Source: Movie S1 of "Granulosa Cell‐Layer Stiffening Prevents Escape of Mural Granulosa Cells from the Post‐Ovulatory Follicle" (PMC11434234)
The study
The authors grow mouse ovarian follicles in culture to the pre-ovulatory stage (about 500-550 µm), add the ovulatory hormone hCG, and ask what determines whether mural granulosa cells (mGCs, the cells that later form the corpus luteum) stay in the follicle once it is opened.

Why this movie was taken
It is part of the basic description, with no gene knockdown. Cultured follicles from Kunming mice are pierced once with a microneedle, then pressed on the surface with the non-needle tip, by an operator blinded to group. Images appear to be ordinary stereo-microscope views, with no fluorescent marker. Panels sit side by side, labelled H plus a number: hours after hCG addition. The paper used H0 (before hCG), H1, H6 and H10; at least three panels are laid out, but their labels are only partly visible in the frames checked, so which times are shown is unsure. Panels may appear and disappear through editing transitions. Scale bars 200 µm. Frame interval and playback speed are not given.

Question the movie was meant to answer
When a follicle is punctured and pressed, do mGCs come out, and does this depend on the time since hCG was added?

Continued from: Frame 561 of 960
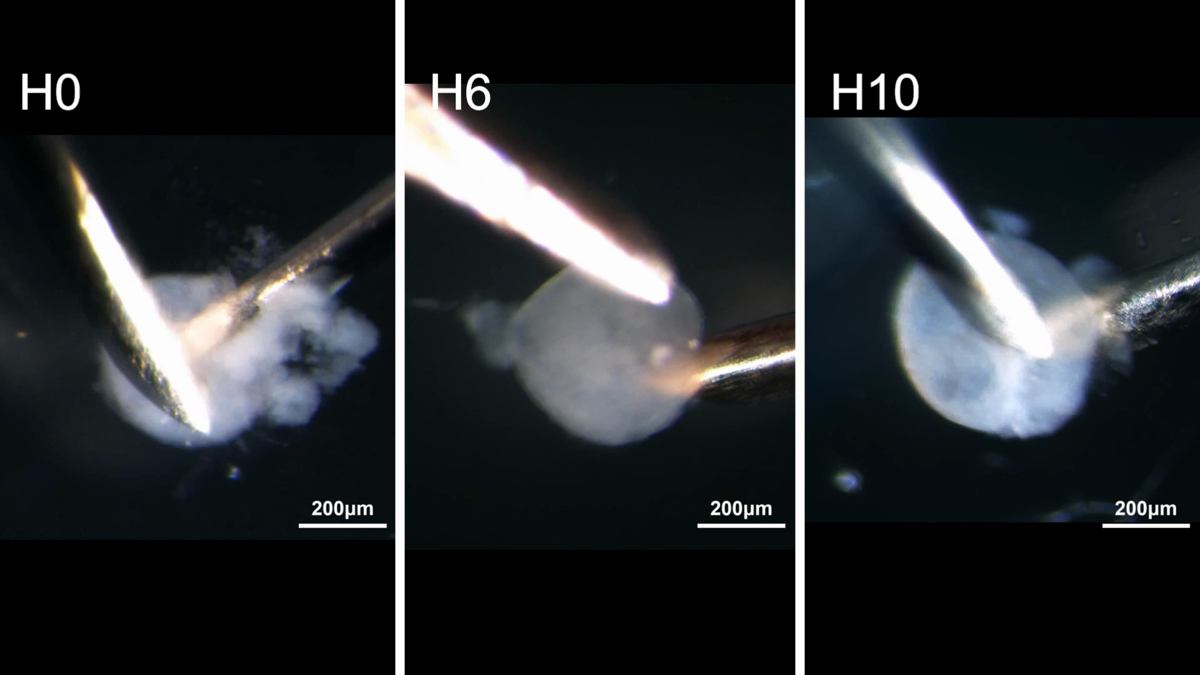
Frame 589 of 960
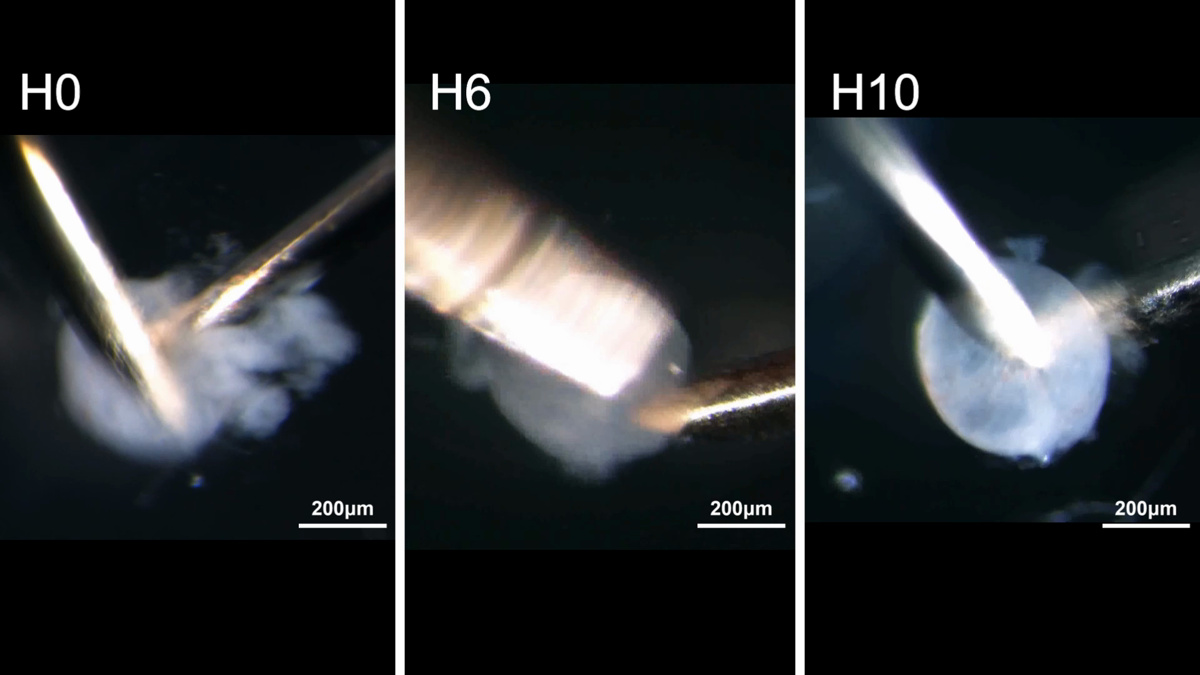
The H6 follicle may be starting to yield a little more. As presses flatten it into a broader disc, a small lump appears on its margin away from the pressing tool and persists through the later presses, where the edge was smooth before. It could be a few more mGCs pushed out, or the wall bulging or outer tissue rolled into view as the body turns; the side clump does not clearly grow. If it is cells, my view that release at H6 stopped early was too firm, though the loss remains far smaller than at H0.

At H0, the released mGC mass gains no clear volume. It shifts with the body and gaps open between its lobes, yet it does not scatter, so the expelled cells probably still adhere to one another.

The H10 follicle flattens, then returns to a nearly full circle, with its edge wisps, small basal nub and the tufts beside its needle essentially unchanged. Nearly all of its lining is still retained under load, although the needle still occupies the hole.

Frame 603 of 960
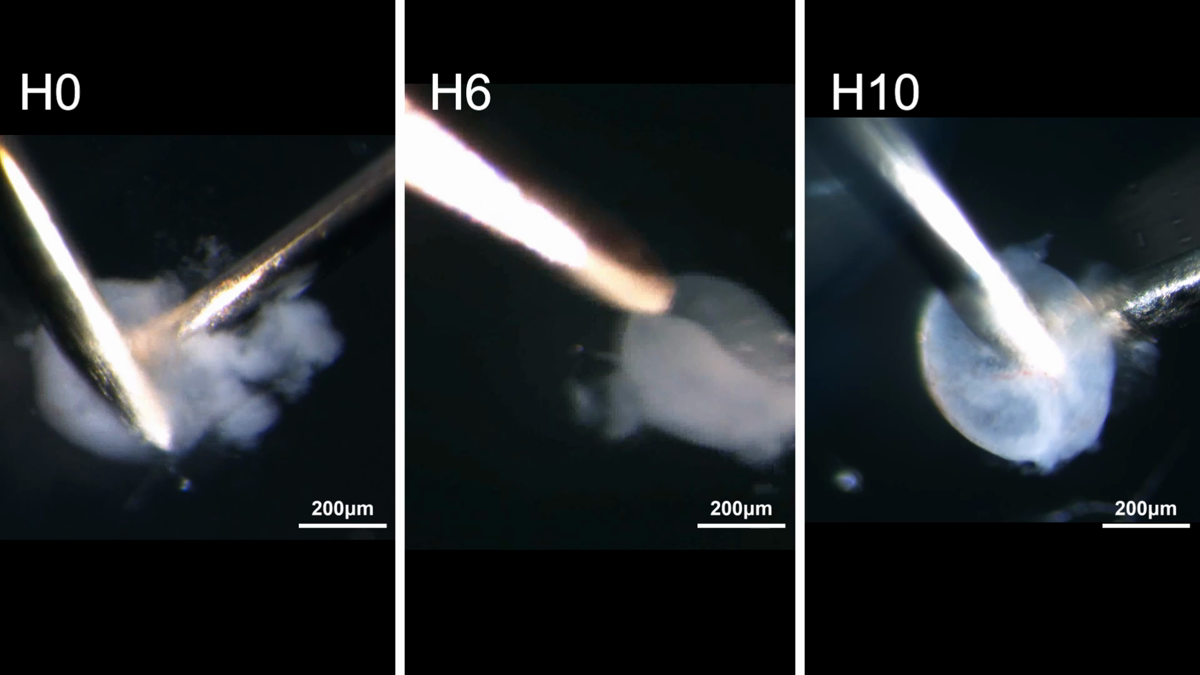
The H6 follicle keeps its body and its small released clump together even when it is dragged, not just pressed. With the tool lifted, it rounds up with the clump and trailing strand about the same size. It is then pressed again and swept quickly toward the needle side, and the clump travels with it, still attached. The clump's cells therefore probably still adhere to each other and to tissue at the wall. The small lump on its margin remained after release, which argues against a bulge that exists only under pressure; a few mGCs or outer tissue remain possible. A clearer zone now lies beside denser tissue near the tool, perhaps a folded wall or the antrum seen from a new angle.

At H0, the released mGC mass shifts and its lobes crowd together without clear growth, again cohering as it moves.

The H10 follicle is indented more deeply, forming a curved fold, yet the small tufts on either side of its needle do not clearly grow, consistent with continued mGC retention.

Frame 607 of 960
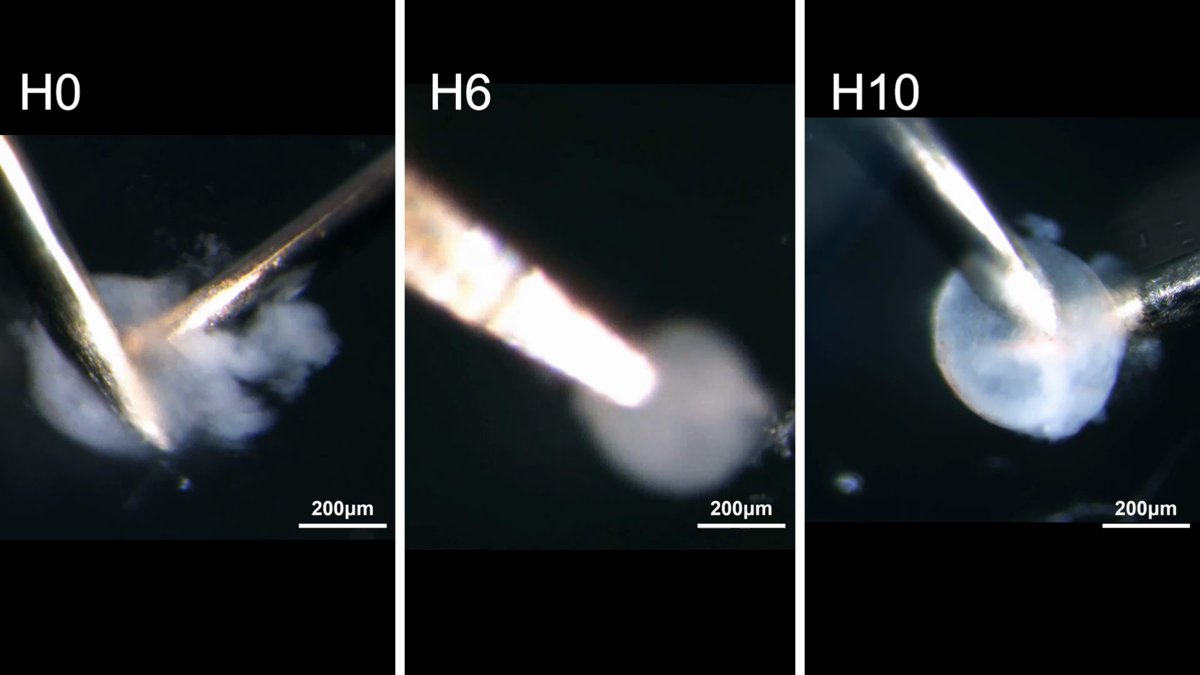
The H6 follicle recovers some shape just after the sweep. Its stretched, folded body becomes fuller and the clear zone shrinks, while the small clump still hangs from the margin. The wall therefore still holds enough fluid and tissue to restore its form, and the clear zone was probably a fold or a tilted view of the antrum rather than a lasting bare patch of wall. The view then jumps to a strongly defocused disc, with the clump no longer visible. Expelled mGCs would not simply re-enter the follicle, so they are hidden by the defocus or the footage has cut to another moment; this smooth outline says nothing about recovery or about whether release has stopped.

The H10 follicle shifts toward its needle, and its fold relaxes. The small tufts and wisps along its edge stay visible, and no large mass emerges. At H0, the released mGC mass moves slightly with the body without clearly growing.

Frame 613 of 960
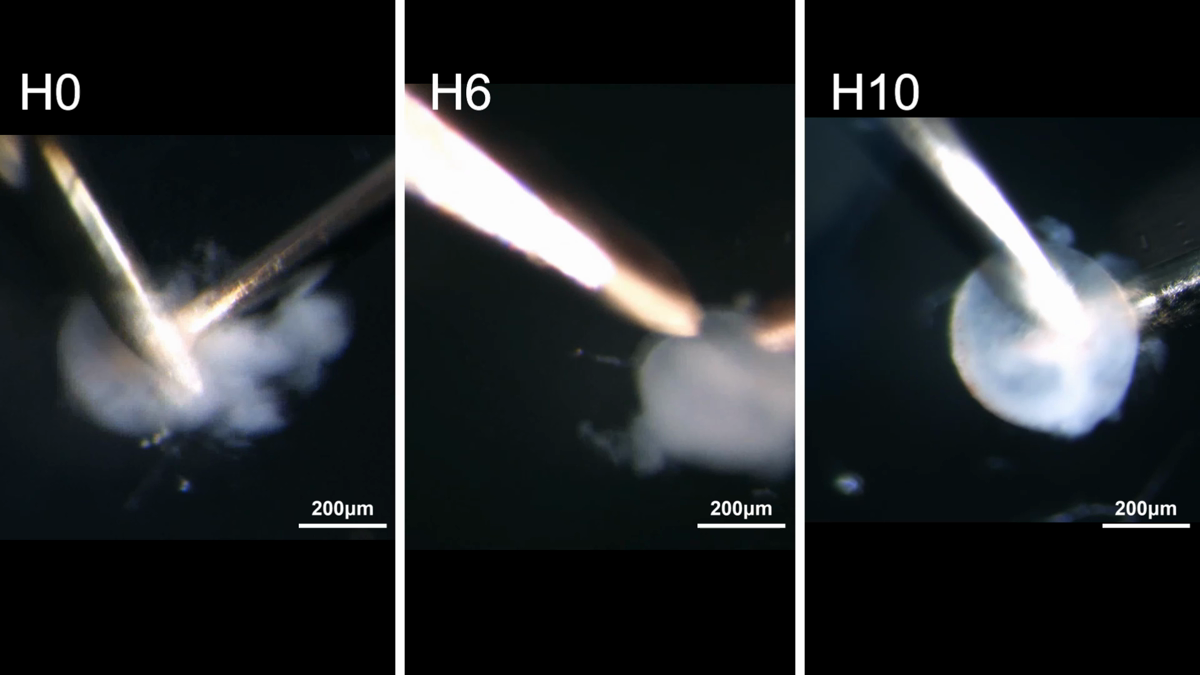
The H6 follicle still carries its small clump of released mGCs. The clump and its thin strand come back into view almost at once, too suddenly to be fresh outflow, so they had only been lost to focus or to a cut. The tool then dents the wall into a shallow notch while the tissue on either side bulges. The clump stays joined at the margin, without clear growth, so its cells probably still adhere to one another and to the lining. A small nub beside the notch could be mGCs or outer tissue.

At H0, the body and its released mass move together as the tool shifts, and the lobes stay joined rather than dispersing. The H10 follicle becomes more evenly round as its fold fades, with its edge wisps and needle-side tufts essentially unchanged. Most of its mGCs remain retained through this load and recovery, with the needle still in place.

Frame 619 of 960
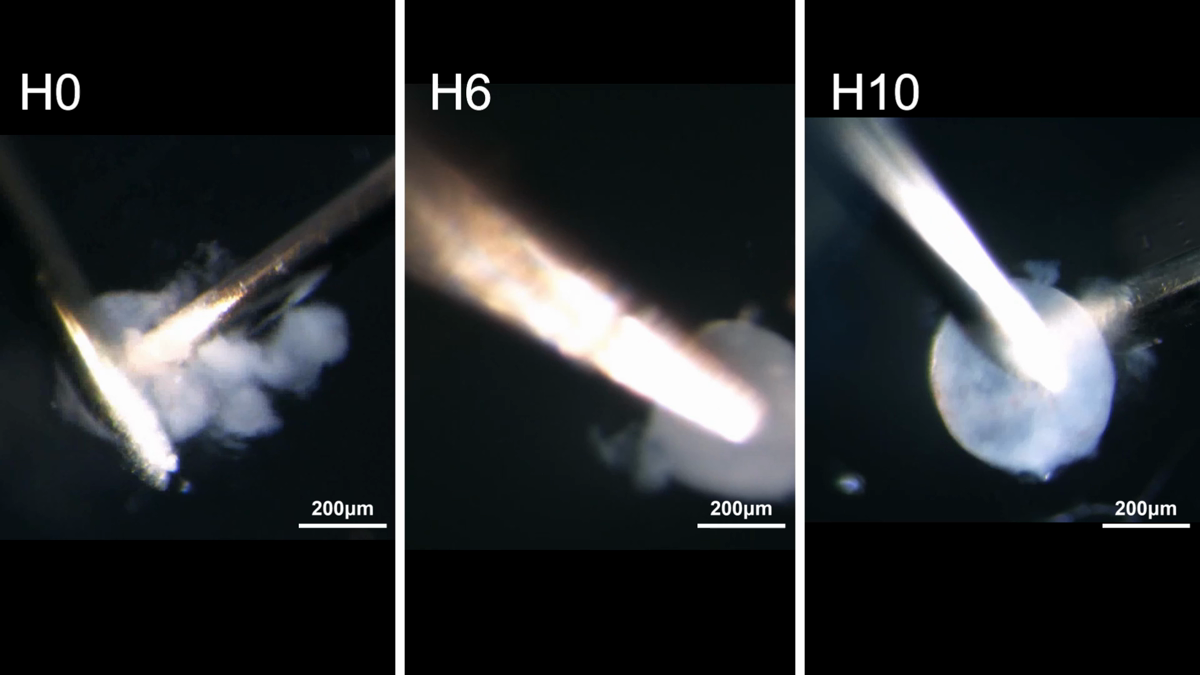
The H0 follicle changes outline mainly because the tool moves from its middle to its far side: the tool now covers and flattens much of the body, leaving dense tissue by the needle and a thin crescent beyond. The same crescent appeared during earlier presses and filled out again when the tool shifted, so this is probably reversible flattening rather than a wall stripped of mGCs. The released mass gains little area, and its lobes stay joined, so those cells still cohere.

The H6 follicle loses its notch as the tool lifts, then is pressed from above; the released clump follows the body without growing. The thin strand stays in place while the body moves, so it is probably a separate fibre rather than attached tissue, as I had said.

The H10 follicle slides slightly away from the needle yet stays nearly circular. Only its small tufts remain near the needle, with no larger mass following, consistent with firm mGC retention.

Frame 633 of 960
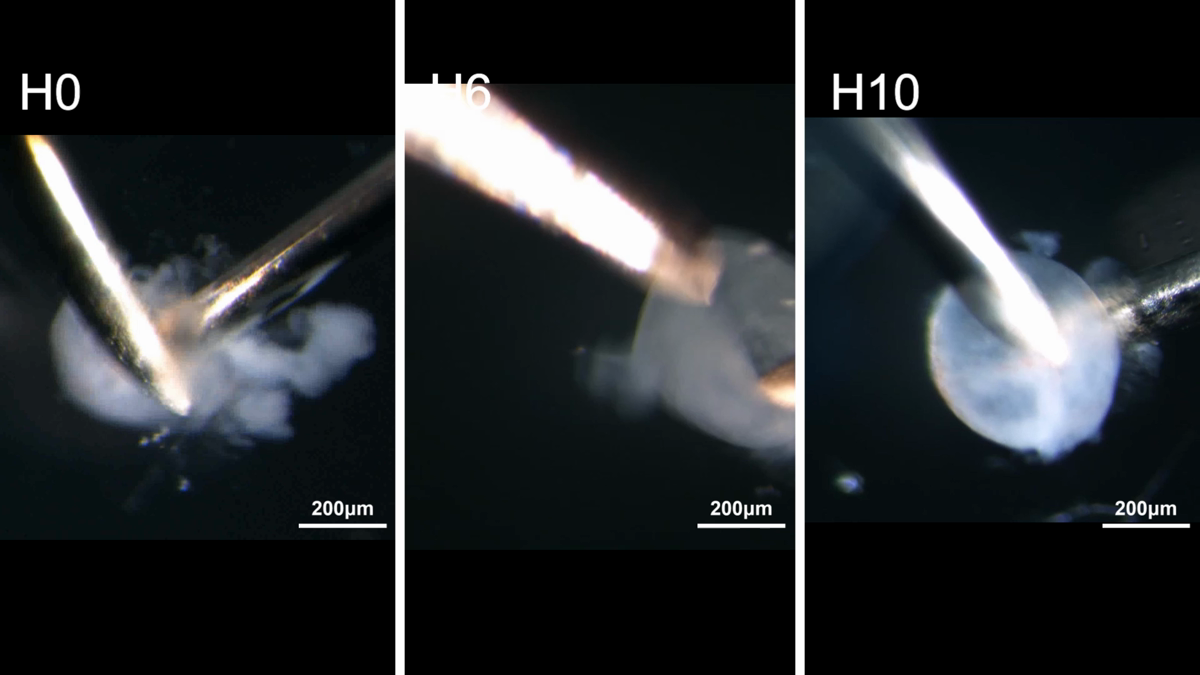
The H0 follicle still holds a substantial part of its tissue. As the tool comes back over the middle, the part beyond it swells from a thin crescent into a dense, rounded bulge, confirming that the tool had been flattening that part. The released mass reaches slightly farther from the body as a gap widens between its lobes, which looks more like rearrangement than fresh outflow. Its cells mostly still cohere, though a few specks near the tool tip could be small fragments coming loose.

The H6 follicle is pressed repeatedly and then dragged, and its released clump follows without clear growth. A clearer zone reappears beside a dense band as the body is dragged, which supports a fold or the antrum made visible by strain.

The H10 follicle shifts slightly toward its needle and creases under the tool, yet only its edge wisps and small needle-side tufts show. Most of its mGCs remain retained, with the needle still in the hole.

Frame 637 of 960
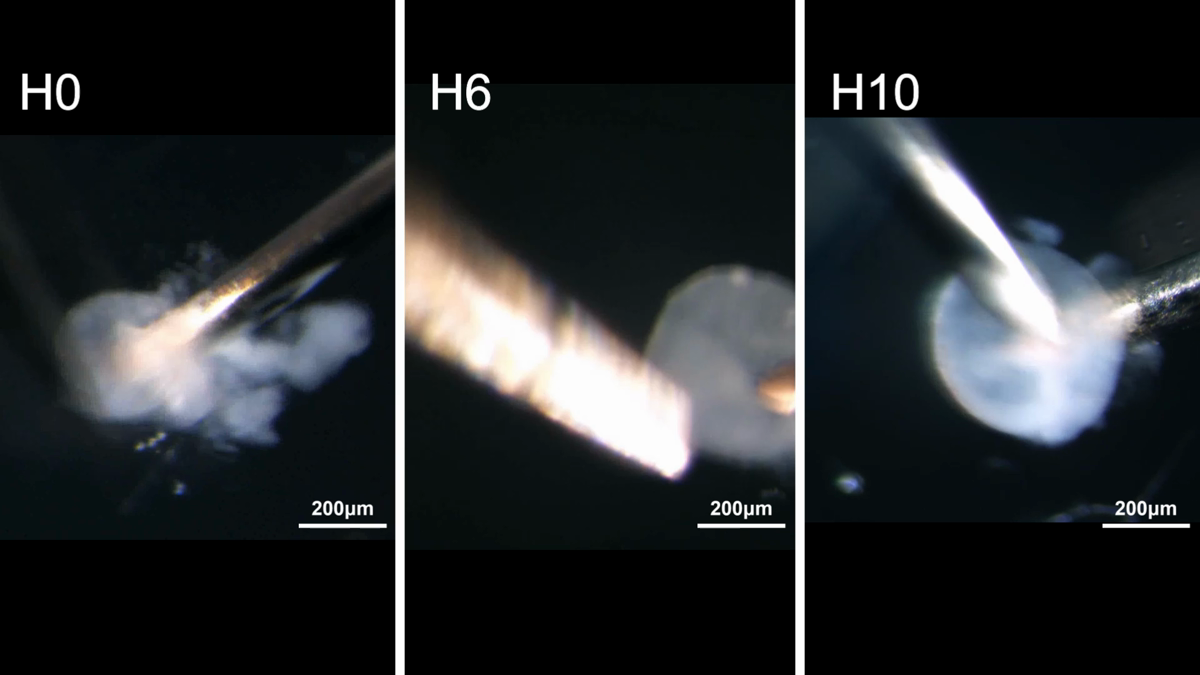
With the load off, the H0 follicle appears as a blurred, rounded body that merges with the released mGC mass at the needle. It is not a full, smooth ball in this view, but the needle lies across it and it is out of focus, so how much lining and fluid it has lost cannot be judged here. The remaining tissue keeps its shape without the tool's support. The released mass stays lobed and in place, so it does not draw back when pressure falls, as expected of cells that have lost their hold. The specks beside the former tool tip do not move with the body, so they are probably free fragments or debris.

The H6 follicle loses its indentation when the tool briefly lifts, and its clump swings with the body, still attached at the margin. The tool then sweeps across and hides the clump, so further release there cannot be judged.

The H10 follicle shifts slightly and stays nearly circular under load, with its small needle-side tufts unchanged, consistent with continued mGC retention.

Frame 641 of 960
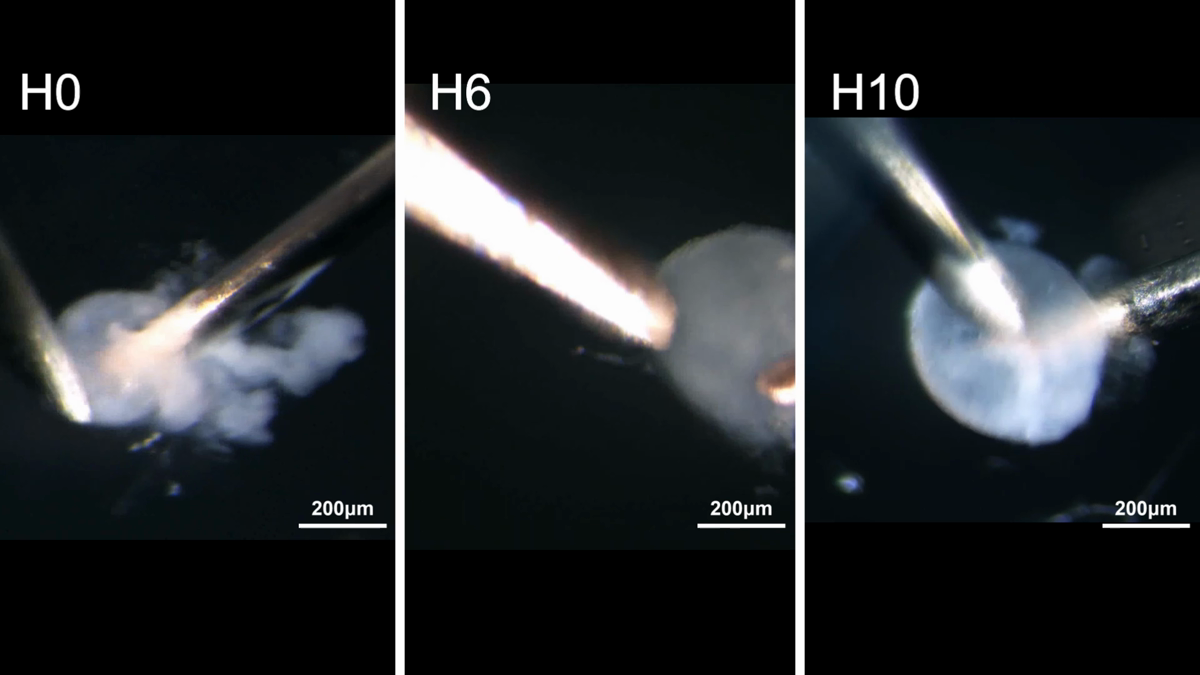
The H0 follicle stays stable during its brief rest. The body and released mGC mass stay put, then sharpen abruptly as the tool returns to the far edge. The sharper view reflects focus or a cut rather than tissue change. It shows dense tissue still in the body and the same joined lobes outside, so a good part of the lining probably remains and the released cells still cohere.

The H6 follicle shows a broader disc as the tool draws back to its margin, consistent with flattening under load, though tilt could contribute. The thin strand reappears beside the tool, but the released clump does not; it may be behind the tip or out of focus. The lower edge is hazy, so new leakage cannot be judged.

The H10 follicle slides away from its needle and develops a sharper crease below the pressing tip. Only its small earlier tufts lie beside the needle, so the wall folds under strain while most of its mGCs apparently stay in place.

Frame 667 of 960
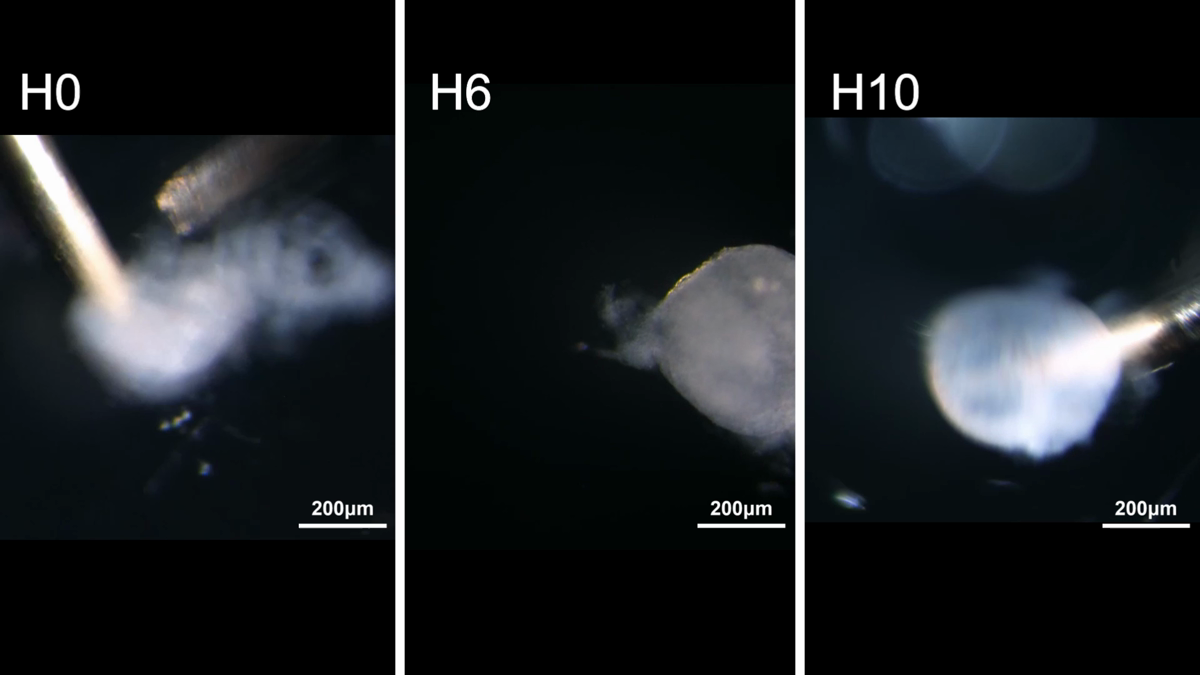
The H6 follicle rests with its small clump of released mGCs unchanged, so the clump missing in my last note was simply hidden by the tool. After both tools leave view, the body keeps a full, slightly angular outline and the clump stays joined at the margin without growing. Most of the lining is thus probably still inside, though the ragged lower edge, near where the needle had been, leaves minor leakage possible.

The H10 follicle loses its sharp crease once the pressing tool lifts and stays nearly round. Its two small tufts remain beside the needle with no larger mass, but the needle still sits in the wall, so a plugged hole remains an alternative to firm mGC retention.

The H0 follicle is pressed with little new outflow, then its needle comes clear, and the expelled mass is drawn out toward it as a wider, hazy sheet with gaps, still joined to the body. The sheet's larger reach probably reflects expelled mGCs sticking to the needle and being pulled as it withdrew, although further release or a cut is possible. Its continuity suggests that many cells still cohere despite losing their hold on the follicle.

